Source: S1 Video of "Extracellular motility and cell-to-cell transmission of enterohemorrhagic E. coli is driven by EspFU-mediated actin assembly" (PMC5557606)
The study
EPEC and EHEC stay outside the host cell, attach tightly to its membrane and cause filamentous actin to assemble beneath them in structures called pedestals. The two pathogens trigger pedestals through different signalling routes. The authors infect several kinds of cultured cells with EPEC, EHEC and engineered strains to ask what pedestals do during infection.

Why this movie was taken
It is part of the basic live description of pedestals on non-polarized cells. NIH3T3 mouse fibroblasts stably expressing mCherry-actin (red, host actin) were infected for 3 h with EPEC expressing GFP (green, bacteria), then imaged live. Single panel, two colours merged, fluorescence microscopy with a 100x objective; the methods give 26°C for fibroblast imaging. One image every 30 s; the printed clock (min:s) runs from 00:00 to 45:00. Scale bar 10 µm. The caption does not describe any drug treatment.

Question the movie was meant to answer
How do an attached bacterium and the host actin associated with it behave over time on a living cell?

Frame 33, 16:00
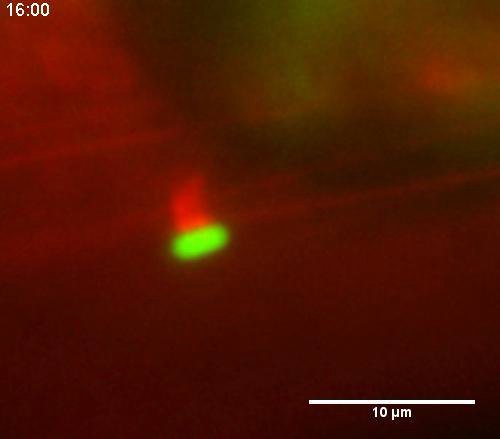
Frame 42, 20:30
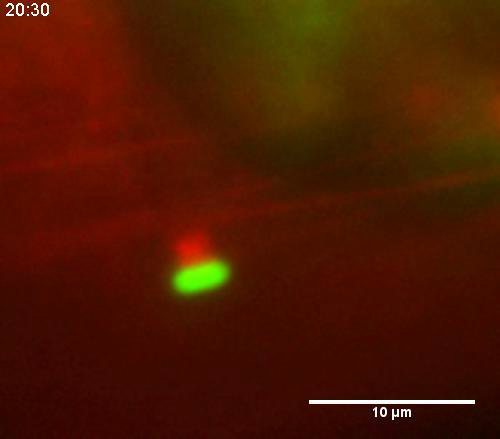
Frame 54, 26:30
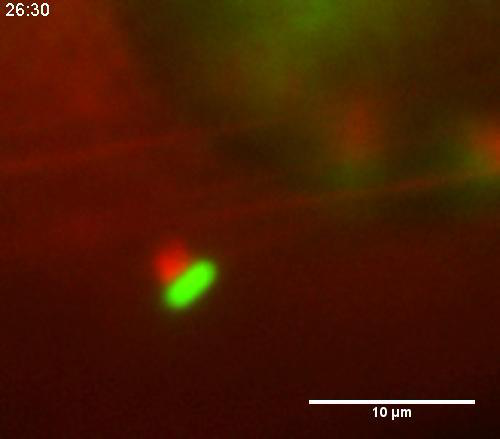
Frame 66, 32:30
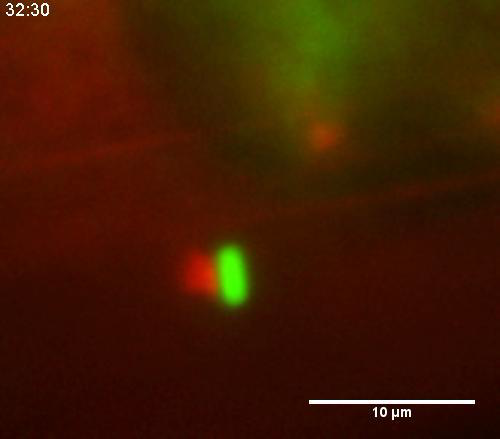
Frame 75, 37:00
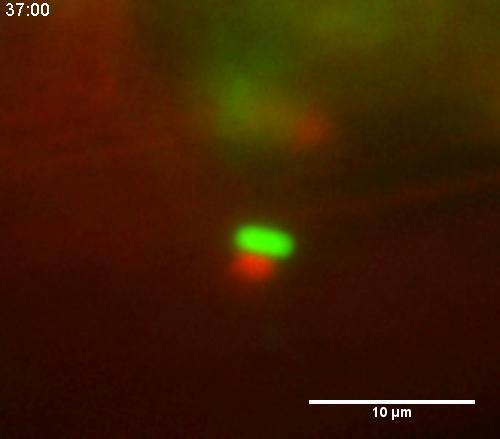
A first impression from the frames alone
A stub of about 2 µm survives an eight-minute stall, which a simple fixed-lifetime treadmill would not predict. Seen: from about 20:30 to 28:30 the bacterium moves at only about 0.1 µm/min, yet a compact pedestal of roughly 2 µm remains. Earlier, at about 1 µm/min, the column was 3.5-4 µm. Inference: if length were speed multiplied by a fixed filament lifetime, the stub should almost vanish during the stall. So either filaments keep assembling and slip rearward into the cell without moving the bacterium (a disengaged clutch), or turnover drops and the stub is stabilised. Both would be a different mechanical state from the running pedestal, and the later restart shows it is reversible.

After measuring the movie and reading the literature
Actin under a stalled bacterium shrinks but persists
When one gut bacterium surfing on a cell all but stopped for about eight minutes, the long actin tail behind it melted away, but a short block of actin 1.5-2 µm thick stayed under it and turned with it; whether that block is being renewed or has merely stopped breaking down cannot be told from this movie.

The test that would decide the mechanism, following marked actin in the stalled pedestal, cannot be run on this movie, and everything below comes from one bacterium and one long stall.

An EPEC bacterium on a fibroblast ran at about 1 µm/min, almost stopped for about eight minutes, then turned and ran again. The first reader saw a stub of actin survive the stop and argued that a tail whose length is speed times a fixed lifetime should have vanished.

The stop is real: 0.094 µm/min net in frames 42-57, against 0.98 before and 0.62 after. The stub is real but not constant: 2.7 µm wide at half height in the run, 2.1 µm early in the stall, 1.6 µm at its end. Blur does not account for this. Total red signal halves while the bacterium slows (1053 to 556, frames 34-43) and then nearly levels off.

So the pedestal behaves as two parts. The trailing part is lost within minutes, as expected if actin left behind fades to half in 1.5-3 min. The part next to the bacterium does not follow speed: lifetimes of 3-4 min predict 0.2-0.6 µm in the stall, and 1.5-2.2 µm is seen. Restarting brings no lasting gain in length or signal. Three other slow episodes also keep their actin, but they are too short to count, and in one the pedestal lengthened. Length and signal before about frame 31 are also affected by focus.

Why the cap persists is open. I first took its change of place (71% new area) as a sign of renewal. Seen from the turning bacterium, only 12% is new: the cap swings round nearly as one body, which renewal at the contact and a stabilised block both allow. I still favour renewal, at about 50%, because the same actin fades normally before and after the stall. Growth along the optical axis is not excluded. A different mechanical state, such as a slipping clutch, is not shown.

The source paper says that some pedestals stay nearly stationary while others move, and cites assembly rates within pedestals. Its Fig 2A shows frames of this movie without measuring length; Figs 6 and 7 do not measure it either. The same group later argued for continuous assembly. The older pedestal-dynamics papers could not be opened, and the other movies have no actin label. This is a modest single example of a known kind.

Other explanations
1. Stabilised stub (turnover drops in the stall). For: rigid co-rotation with the bacterium (overlap 0.70-0.84 from frame 42), slow change of signal and area. Against: the tail was lost normally just before, and left-behind actin decays again from about frame 62. Not excluded; about 25%.

2. Upright or tilted column, with growth along the optical axis (the reader's refuting condition). For: single plane; FWHM falls while peak red rises over frames 41-57. Against: tilt alone should roughly keep widefield signal, but it halved over frames 34-43; the bacterium's apparent size is stable. About 15% as main cause, likelier as a contribution; a z-stack is needed.

3. Disengaged clutch as a distinct state with rearward slip. No marks in the actin, so flow is unmeasured. It is a special case of continued assembly; about 10%.

4. Blur making a thin sheet look thick: rejected as the full account.

5. Bleaching, drift, focus: rejected for the persistence (background fell only 8%). Focus does affect length and signal before about frame 31, so the fast-run comparison is weaker than the stall itself.

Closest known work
Nearest opened: PMC5557606, the source. Same: stationary and moving pedestals in this preparation. Different: no length through a stall. What is left as new is one bacterium passing from run to stall and back, with the tail and cap measured.

PMC6310289 (passages read): same group, EPEC on mCherry-actin NIH3T3 cells, average 1.02 µm/min; argues for continuous assembly and pedestal maintenance through mDia1 and Arp2/3. No single-bacterium stall analysis in the passages read.

PMC10152149 (passages read): reconstituted actin comets keep a stable size when assembly equals disassembly. Same principle; on beads, not cells.

PMC12330885 (opened for turnover terms only, no match): pedestal length depends on palladin and ArpC2, from its abstract.

Not opened (outside the open set): Shaner et al. 2005 and Sanger et al. 1996, listed in PMC4633291 and PMC6310289. From memory they treat actin dynamics in stationary pedestals and changes of pedestal length; that is a lead, not a test.

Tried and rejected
- Newly lit stub area as evidence of renewal: rejected after the co-rotating test (71% new in image coordinates, 12% new in the bacterium's frame).
- Fixed-lifetime fit with free offset over frames 30-60: needs a 1.75 µm offset and a 1 min lifetime, that is, a persistent cap. Over the stall alone it is hardly better than a constant.
- Speed against FWHM: rho 0.65 in frames 26-60, -0.42 in 42-85, 0.22 in 26-85, so there is no stable relation.
- Three short slow episodes as repeats: too short to test the claim.
- Lab-fixed decay during the stall (4.5-8.5 min) as a filament lifetime: the stub pivots off the point.
- Edge widths of red as a blur measure: too variable before frame 40.
- Literature searches on stationary-pedestal turnover, photobleaching and stall returned no paper whose title or abstract reports this measurement.

